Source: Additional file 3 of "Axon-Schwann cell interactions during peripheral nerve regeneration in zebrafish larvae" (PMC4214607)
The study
The authors cut the posterior lateral line nerve of living, anaesthetised zebrafish larvae with an electrical pulse from a tungsten electrode, then follow the axons and Schwann cells. The pulse severs the nerve and also kills Schwann cells locally, within about 80-100 µm.

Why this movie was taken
To watch both cell types at the injury site. The larva is double transgenic, Tg(neurod:TagRFP;foxd3:GFP), with axons in red and Schwann cells in green, and was cut at 72 hours post fertilization. Three stacked panels show the same field: merge (top), red channel (middle), green channel (bottom). Anterior, the side of the ganglion (proximal), is left; distal is right. The paper does not identify the branched red fibres above and below the horizontal nerve. Frames are projections of fluorescence stacks. The text says recording began 5 h after the cut; the caption gives 12 h of imaging, while the related figure gives 5-11 h after the cut at 2 min intervals, so the frame interval is uncertain. No clock or scale bar is visible.

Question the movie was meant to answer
How do axons and Schwann cells on each side of the injury behave over time, and how do they relate to each other?

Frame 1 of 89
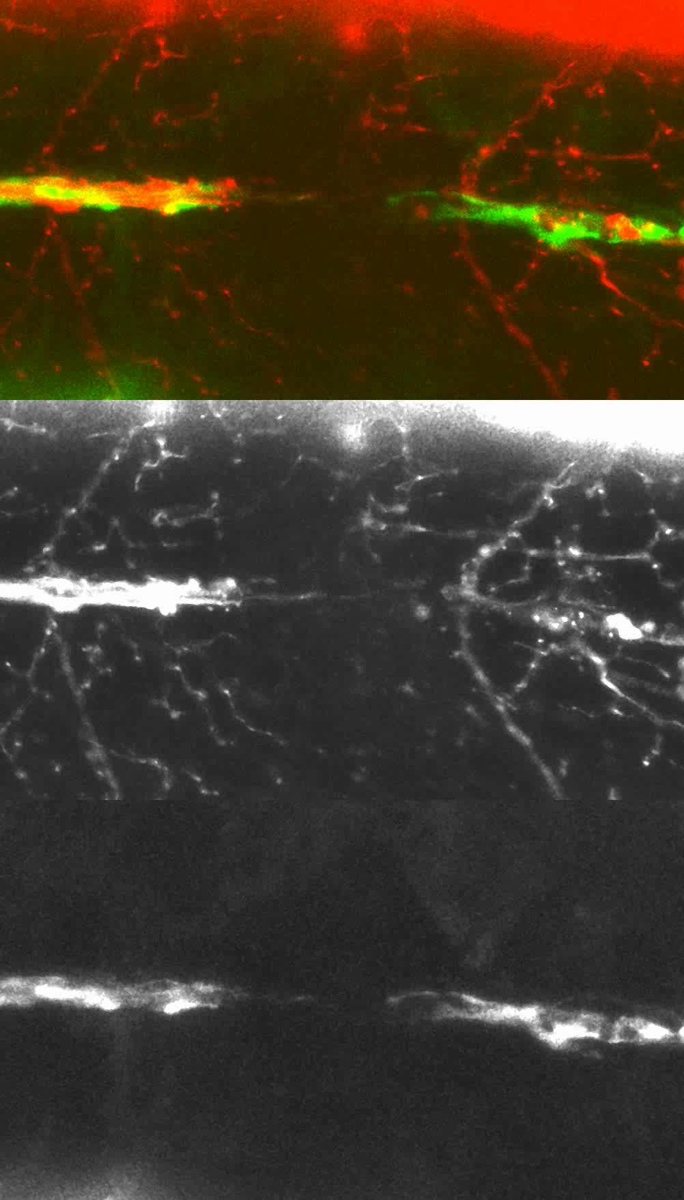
The posterior lateral line nerve carries sensory axons from a ganglion behind the ear along the trunk to neuromasts, the skin organs that detect water movement. Schwann cells line these axons and normally support and eventually myelinate them. The cut isolates the distal axons from their cell bodies and kills the local Schwann cells, so the movie asks how the survivors on each side rebuild a path, and which cell type leads.

About five hours after injury, the two sides are in different states. The proximal axons, still connected to their cell bodies, form a thick, continuous TagRFP bundle with Schwann cells along it. From the stump, one or a few thin axonal processes already reach into the gap, with a faint GFP thread alongside, so a Schwann cell process probably accompanies them.

Distally, Wallerian degeneration is under way but uneven. Most TagRFP is in clumps, yet the largest clump lies at the end of a fainter strand that runs on distally, so it may be the swollen end of an axon remnant that has not yet broken up. In this nerve after a laser cut, fragmentation began at about 3 h and clearance at about 5 h [PMC3780720]. The Schwann cells there have survived losing their axons: they remain a connected GFP strand and point tapering processes toward the proximal stump. Some clumps sit in GFP-poor hollows, where Schwann cells, or unlabelled macrophages between them, may be enclosing debris.

The branched TagRFP fibres above and below are unidentified; many look intact, so they should not be counted as regrowing lateral line axons.

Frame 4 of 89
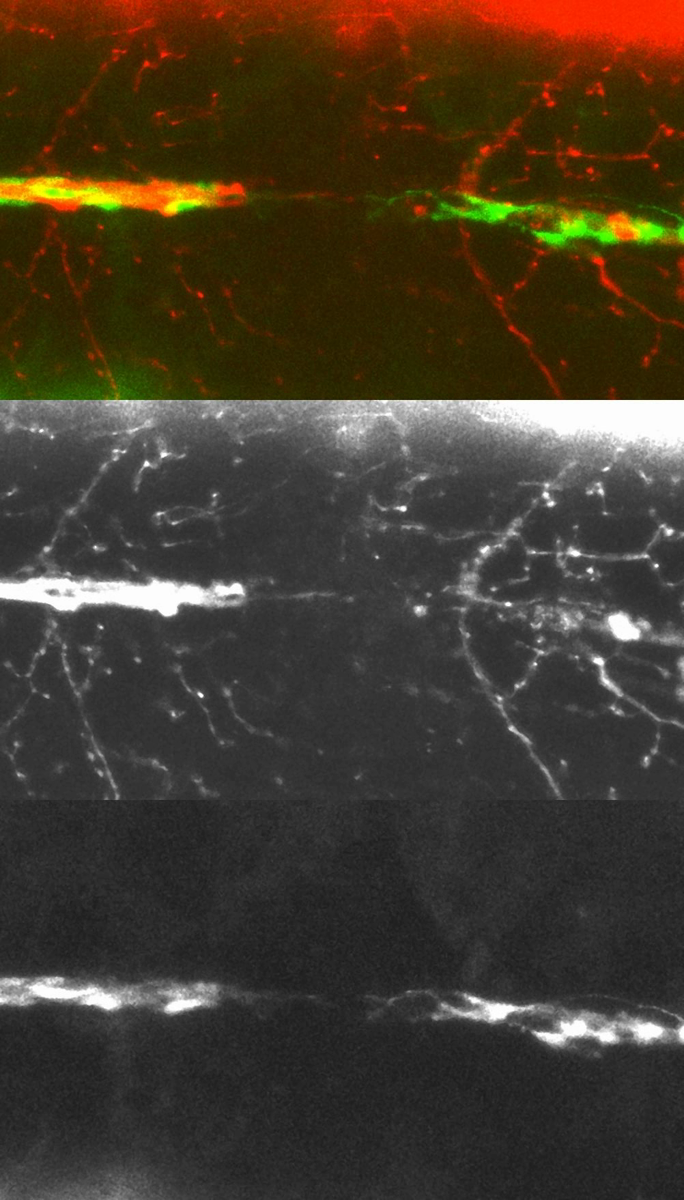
Both sides are now closing the gap with thin exploratory processes, while the bulk of the nerve stays put. The thick proximal axon bundle ends where it did before, but the fine TagRFP process ahead of it can be followed somewhat farther distally. Its faint GFP companion also reaches a little farther, though not clearly beyond the axon, so these frames do not show which one leads.

The distal Schwann cells are remodelling more obviously. Their leading end has thinned into slender, forked processes that reach farther toward the proximal stump, and another fine process now arches beside the strand farther back. This is probably actin-driven probing, and it occurs before any regrowing axon visibly touches these cells, so contact with one does not seem to be required.

The largest axon fragment persists among the distal Schwann cells, but the GFP-poor hollows have changed shape, so the cells are shifting around the debris; clearance is not yet evident.

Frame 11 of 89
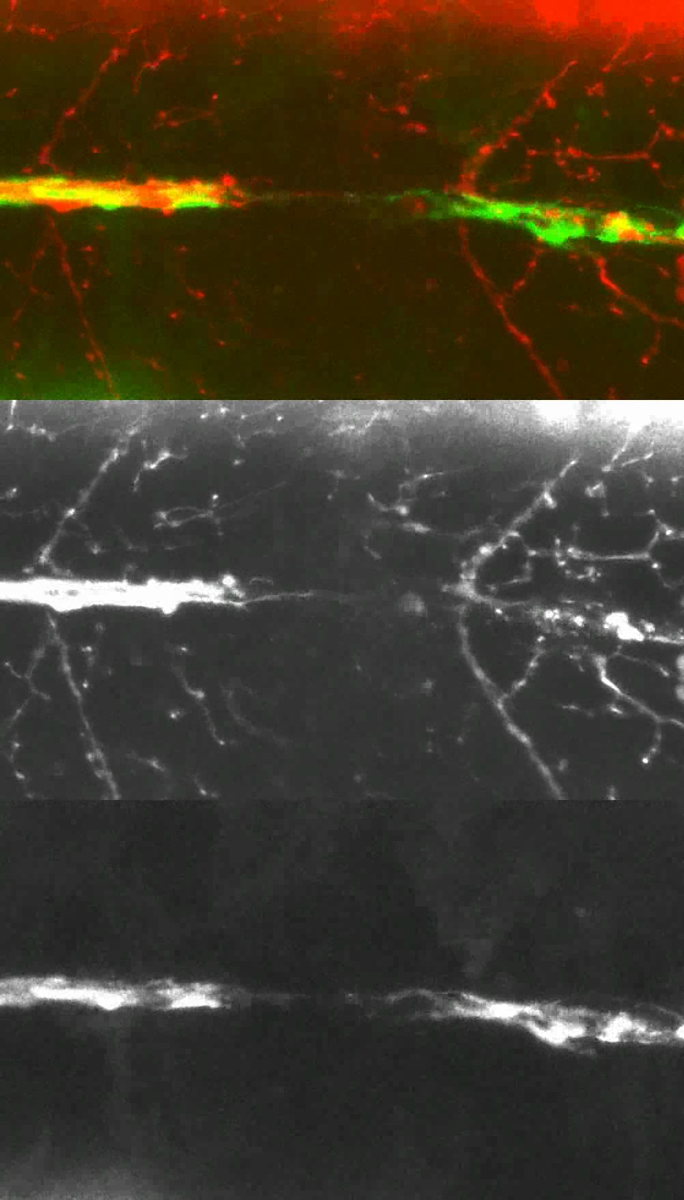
The Schwann cells on the distal side are gaining ground in the gap while the proximal axons hold their reach. The distal cells' leading GFP thread extends steadily toward the stump, by about a tenth of the gap, while a second, lower prong forms a small swollen tip and then fades. Both are probably actin-driven sampling, but here one process is kept and the other lost.

The proximal axon bundle still ends at the same place. Its leading TagRFP process stays clearest near the stump and fades toward the distal Schwann cells, and a faint GFP thread runs beside it. The GFP from the two sides is therefore converging, but the middle is still nearly empty and no robust bridge has formed. Contact is possible but not resolved, and neither cell type can be called the leader.

Axon debris is also being reorganised. Distal fragments now form more distinct rounded clumps, and the largest overlaps more strongly with GFP, consistent with Schwann cells wrapping it. The isolated clump near their leading end first brightened and then became broader and dimmer, perhaps through breakdown, although a focus shift could look similar.

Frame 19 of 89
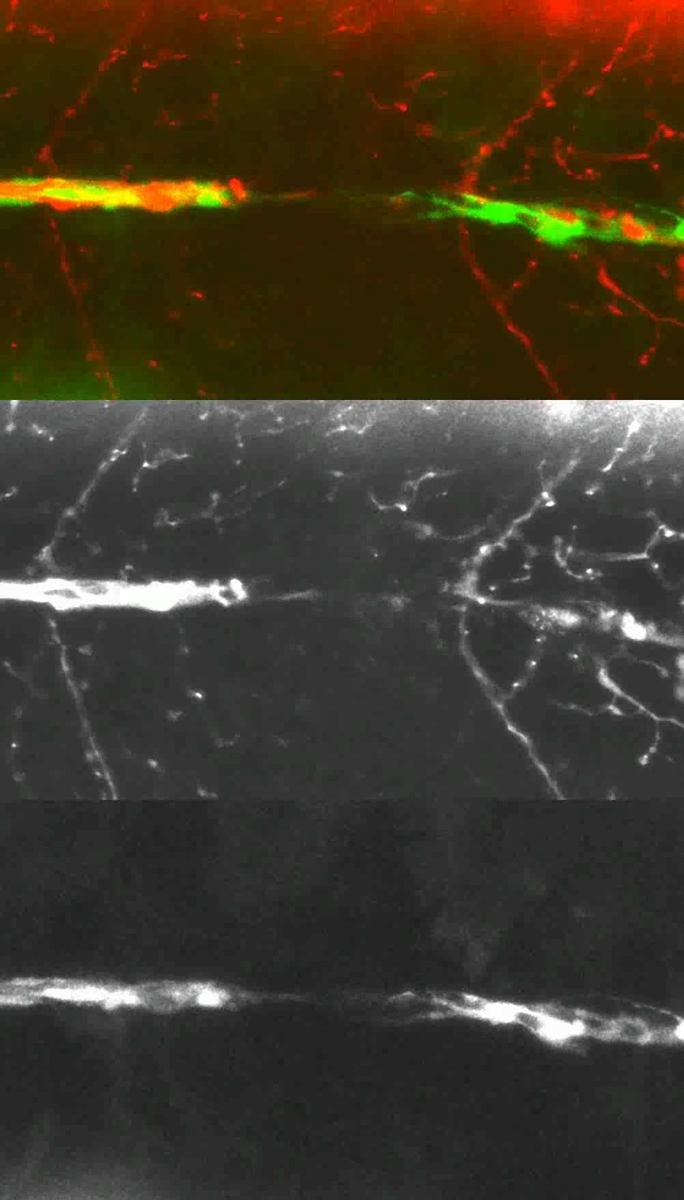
The distal Schwann cells keep their foothold in the gap and reshape around axon debris, but no stable bridge forms. Their leading end has resolved into slender prongs toward the proximal stump. A faint GFP thread holds its farthest reach for much of the interval without becoming thicker, so this still looks like exploration rather than migration of cell bodies.

Proximally, the bulk axon bundle remains stalled while its fine TagRFP process persists, now more distinct near the stump. A GFP thread is clearer along that stretch, consistent with a proximal Schwann cell process accompanying the axon; leadership remains unresolved.

The largest piece of axon debris comes apart early in the interval: its two lobes separate, the upper one dwindles, and the lower, which keeps the faint strand leading distally, stays compact and bright. It now sits in a GFP-poor hollow, so its earlier overlap with GFP was short-lived. In the gap, the isolated TagRFP spot moves toward the stump by about a tenth of the gap and onto the nerve line. A Schwann cell process may be carrying debris, or the spot may belong to an axon too faint to see. The picture softens through this interval, so granularity of the smaller fragments is not good evidence of breakdown.

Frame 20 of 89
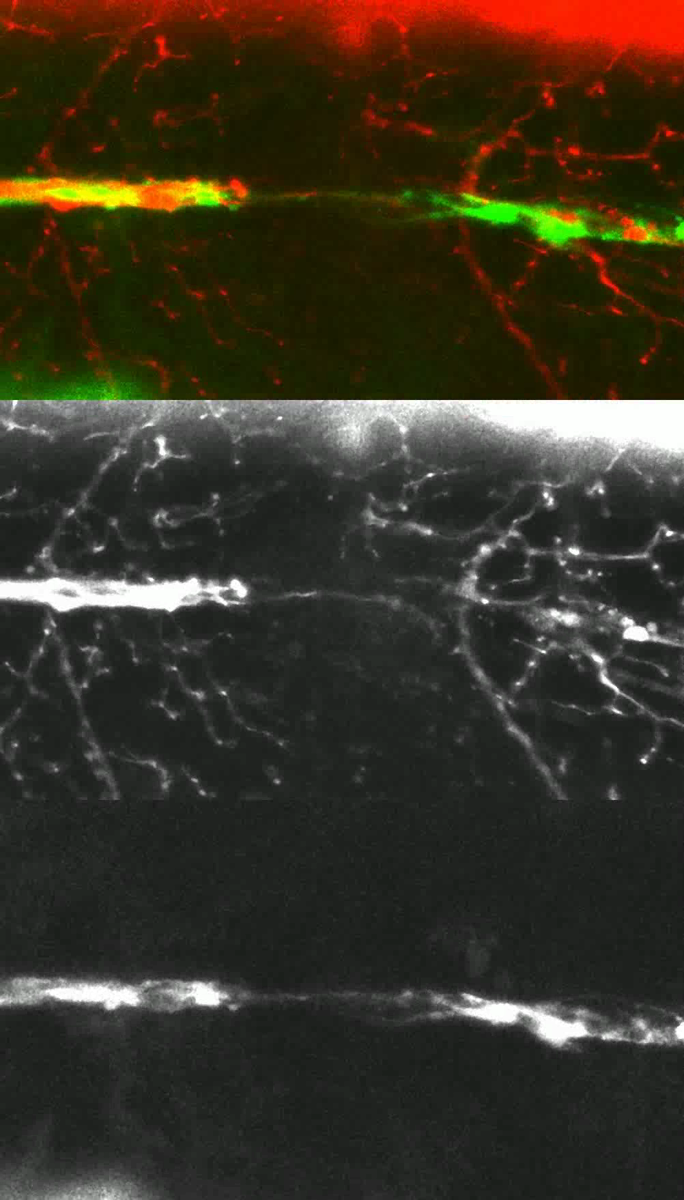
The proximal axons now have a fine process that can be traced across most of the gap, almost to the distal Schwann cells. Near them it bends off the nerve line, and its faint end lies just beside the strand, so it has not clearly joined these cells. A thin GFP thread also connects the two Schwann cell populations, though the projection cannot show whether proximal and distal cells touch. The thread and axon run together for much of the gap and then separate, so neither is shown to lead.

Many unidentified fibres also came into view in this single step, indicating a change in imaging depth or a pause, so much of the apparent advance may be axon that was already there. The TagRFP spot that had been moving toward the stump now lies on this process, which favours its being part of the axon rather than debris.

The bulk axon bundle remains stalled, and large axon fragments persist among the distal Schwann cells.

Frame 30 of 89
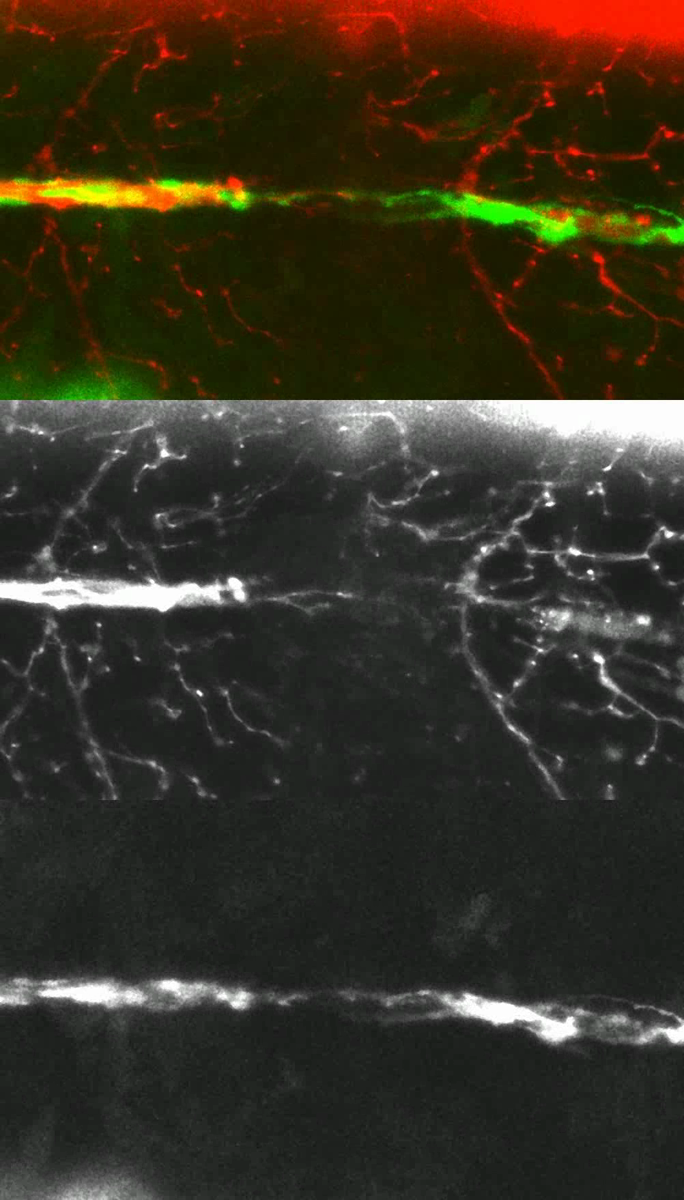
The distal axon remnant has broken up abruptly. The largest TagRFP piece had stayed compact and bright, tapering distally into the strand that leaves the field. Within the last two steps both the piece and its strand collapsed into dimmer, granular TagRFP spread through an elongated space bordered by GFP-positive cell edges. Loss of the clump and strand together fits the sudden fragmentation that ends the lag phase of Wallerian degeneration, in which case the clump was the swollen end of a late-surviving axon; rupture of already enclosed debris would look similar. Whether the material lies inside a Schwann cell, between cells or in an unlabelled macrophage is unresolved. In this nerve, removing leukocytes, but not Schwann cells, delayed debris clearance [PMC3780720].

In the gap, the fine proximal axon process has forked near its middle, while the bent end beside the distal strand is no longer traceable. It probably withdrew as the axon sampled other directions, though thinning or a focus change could also hide it. The proximal Schwann cells extend somewhat more GFP beyond the stump, along the axon process already there, and the distal prongs keep changing shape. The gap still holds only slender processes, and neither cell type clearly leads.

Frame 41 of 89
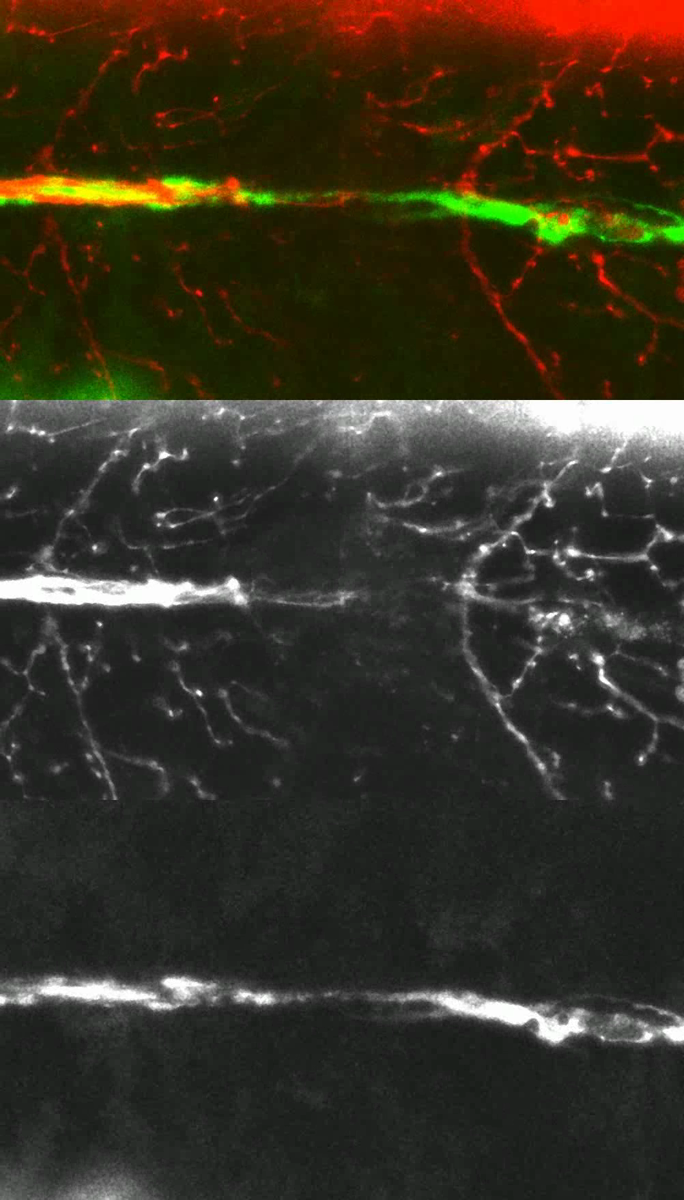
The Schwann cells are strengthening the slender link across the gap while the axons hold their reach. Early in the interval the proximal Schwann cells push strong GFP past the thick axon stump: the signal there more than doubles over about five frames, covers an axon process that was already present, and then stops advancing. The distal prongs meanwhile gather into a more solid taper that meets the thread between them. Cytoplasm flowing into existing processes would explain both, though one GFP label cannot show where one cell ends and the other begins.

The axon fork noted earlier has changed shape: its side branch now runs nearly parallel to the main process, close to the GFP thread, and both fade around mid-gap with little net advance. Realignment along a Schwann cell process could explain this, but does not prove guidance. In the last few frames a second, very faint process leaves the stump at an angle, off the nerve line and without visible GFP beside it.

Among the distal Schwann cells, the dispersed axon material has lost roughly half its signal, and compact bright granules have appeared at the proximal end of its pocket. GFP now outlines a clearer oval around the remainder. This fits continued breakdown within an enclosed space, possibly with lysosomal packaging, but clearance is incomplete.

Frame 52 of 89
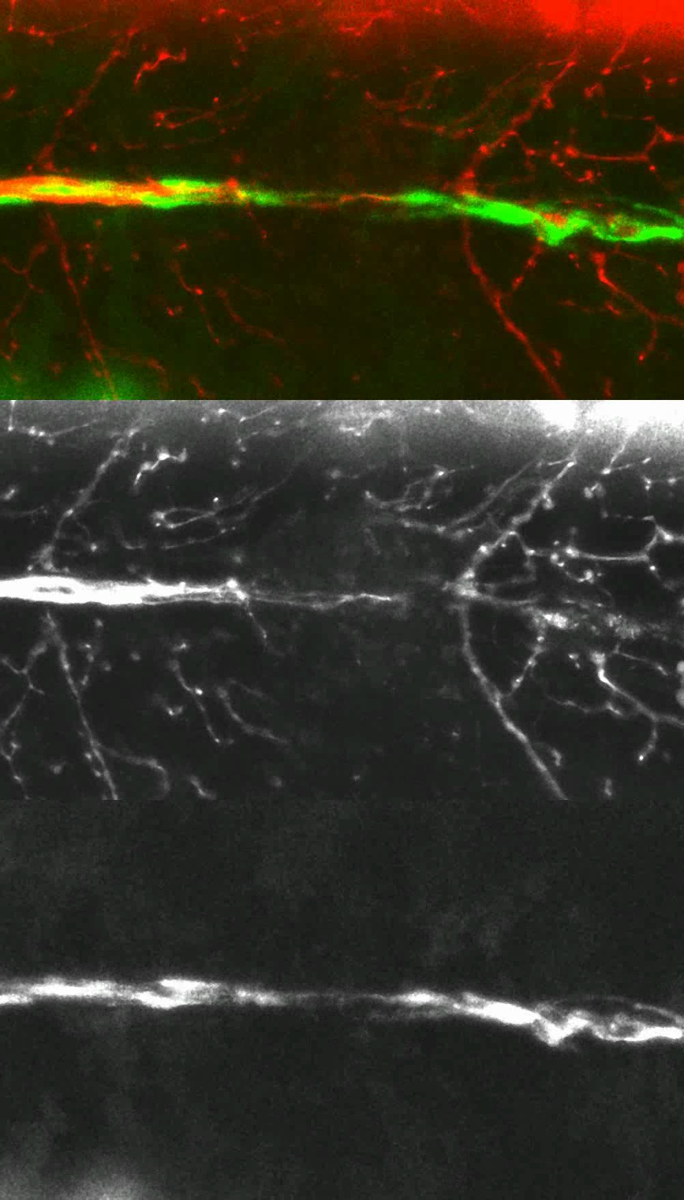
The regenerating axons are advancing again. The leading TagRFP process, which had faded around mid-gap, has extended gradually along the nerve line by about a third of the gap. Its brighter end now meets or overlaps the tapered GFP-positive tip of the distal Schwann cells. It follows the thin GFP thread already spanning the gap, so here the axon is extending along an existing Schwann cell path. That fits glial guidance but does not prove it, and the projection cannot confirm contact.

The faint second process angling away from the stump has brightened and acquired small swellings along its length, still with no visible GFP beside it. Axons can therefore sprout and persist for several frames without a detectable Schwann cell companion, although whether this one will last is unknown.

The distal Schwann cells have thickened near their leading end, probably by moving cytoplasm forward, while the mid-gap thread stays faint; consolidation is thus uneven. Farther back, their debris pocket has contracted into a smaller oval around dimmer axon granules, consistent with continuing breakdown but incomplete clearance.

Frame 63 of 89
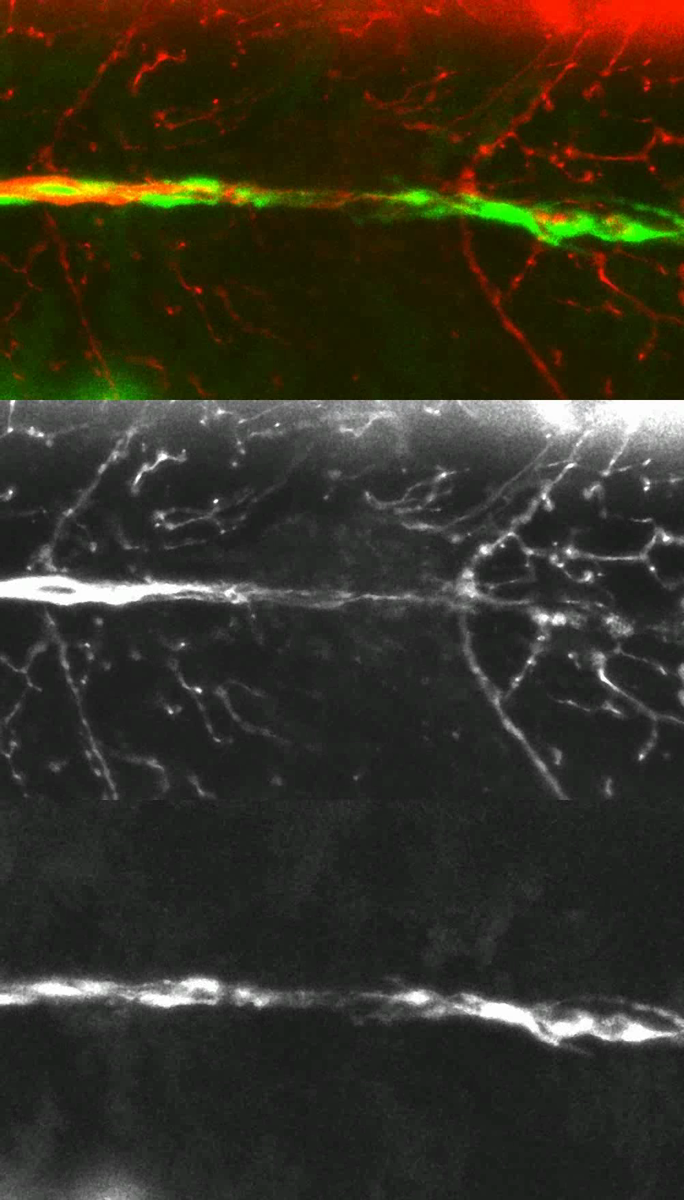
The leading regenerating axon has now crossed the gap. Its fine TagRFP process extended from the tapered tip of the distal Schwann cells to overlap their thicker strand, becoming nearly continuous from the stump. It stays along the GFP path, strengthening the association between axon growth and Schwann cells without proving guidance. Its tip is hard to place because it meets an unidentified fibre crossing the nerve there.

The second sprout, which left the nerve without visible GFP beside it, first lengthened a little and then shortened to a faint stub. This contrast fits axons being stabilised by Schwann cell contact, but one sprout cannot show that. Near the stump, TagRFP in the crossing path has nearly doubled, perhaps because more axons are following the first.

The distal Schwann cells still splay fine prongs into the gap, so probing continues alongside axon arrival. Farther back, GFP fills more of the debris pocket and narrows its hollow, yet compact TagRFP clumps persist, so the cells are remodelling around debris that is not fully cleared.

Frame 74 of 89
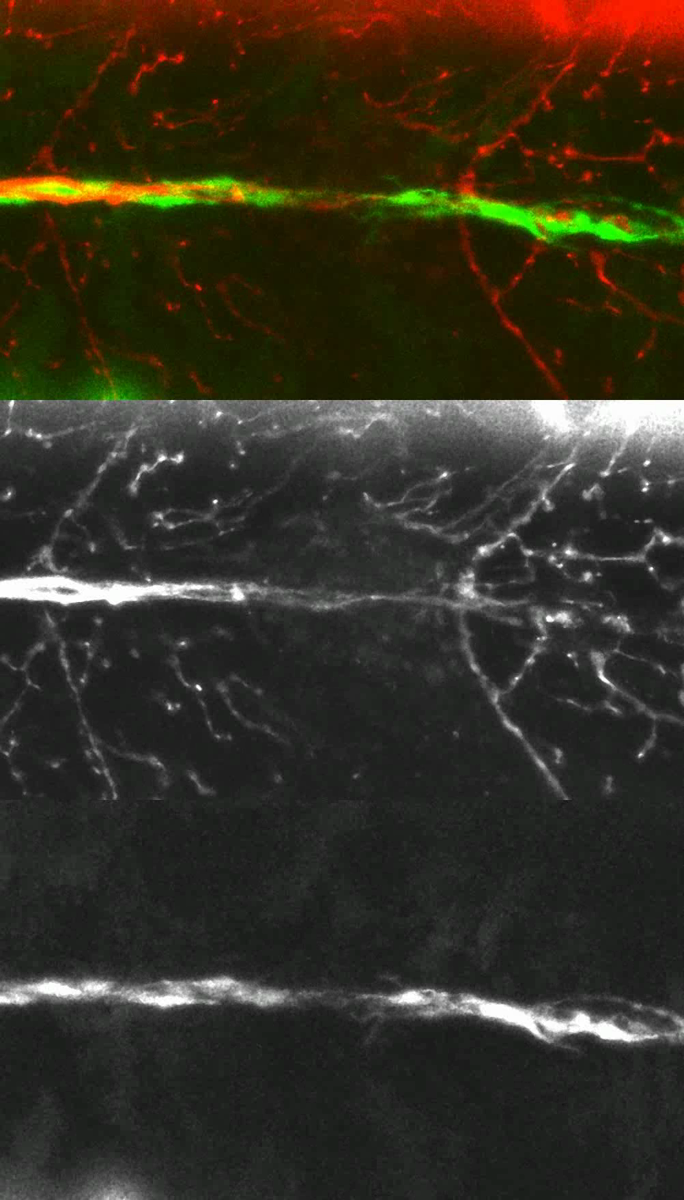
The regenerating axons have grown past the gap and are now extending along the distal Schwann cells. From the crossing unidentified fibre, a TagRFP process advances along the lower edge of the GFP strand, splays out, and by the end of the interval stops just short of the debris clumps with its tip visible. Near the stump, the TagRFP path has broadened into what look like closely parallel strands, consistent with more axons joining the pioneer, although branching or thickening of one axon could look the same. In zebrafish motor nerves, later axons do follow pioneers across the injury [PMC6008306].

The GFP-poor stretch narrows mainly from the distal side, where strong GFP creeps toward the stump. The proximal Schwann cells brighten along the axons but their front hardly moves. From the distal end, one lower prong now points obliquely off the nerve line and is lengthening.

Farther back, distal GFP briefly rounded up between two debris clumps, then flattened into a slimmer strand. The pocket has reopened beneath a thin GFP arch, so the filling I noted earlier was temporary remodelling, not clearance; the TagRFP clumps persist.

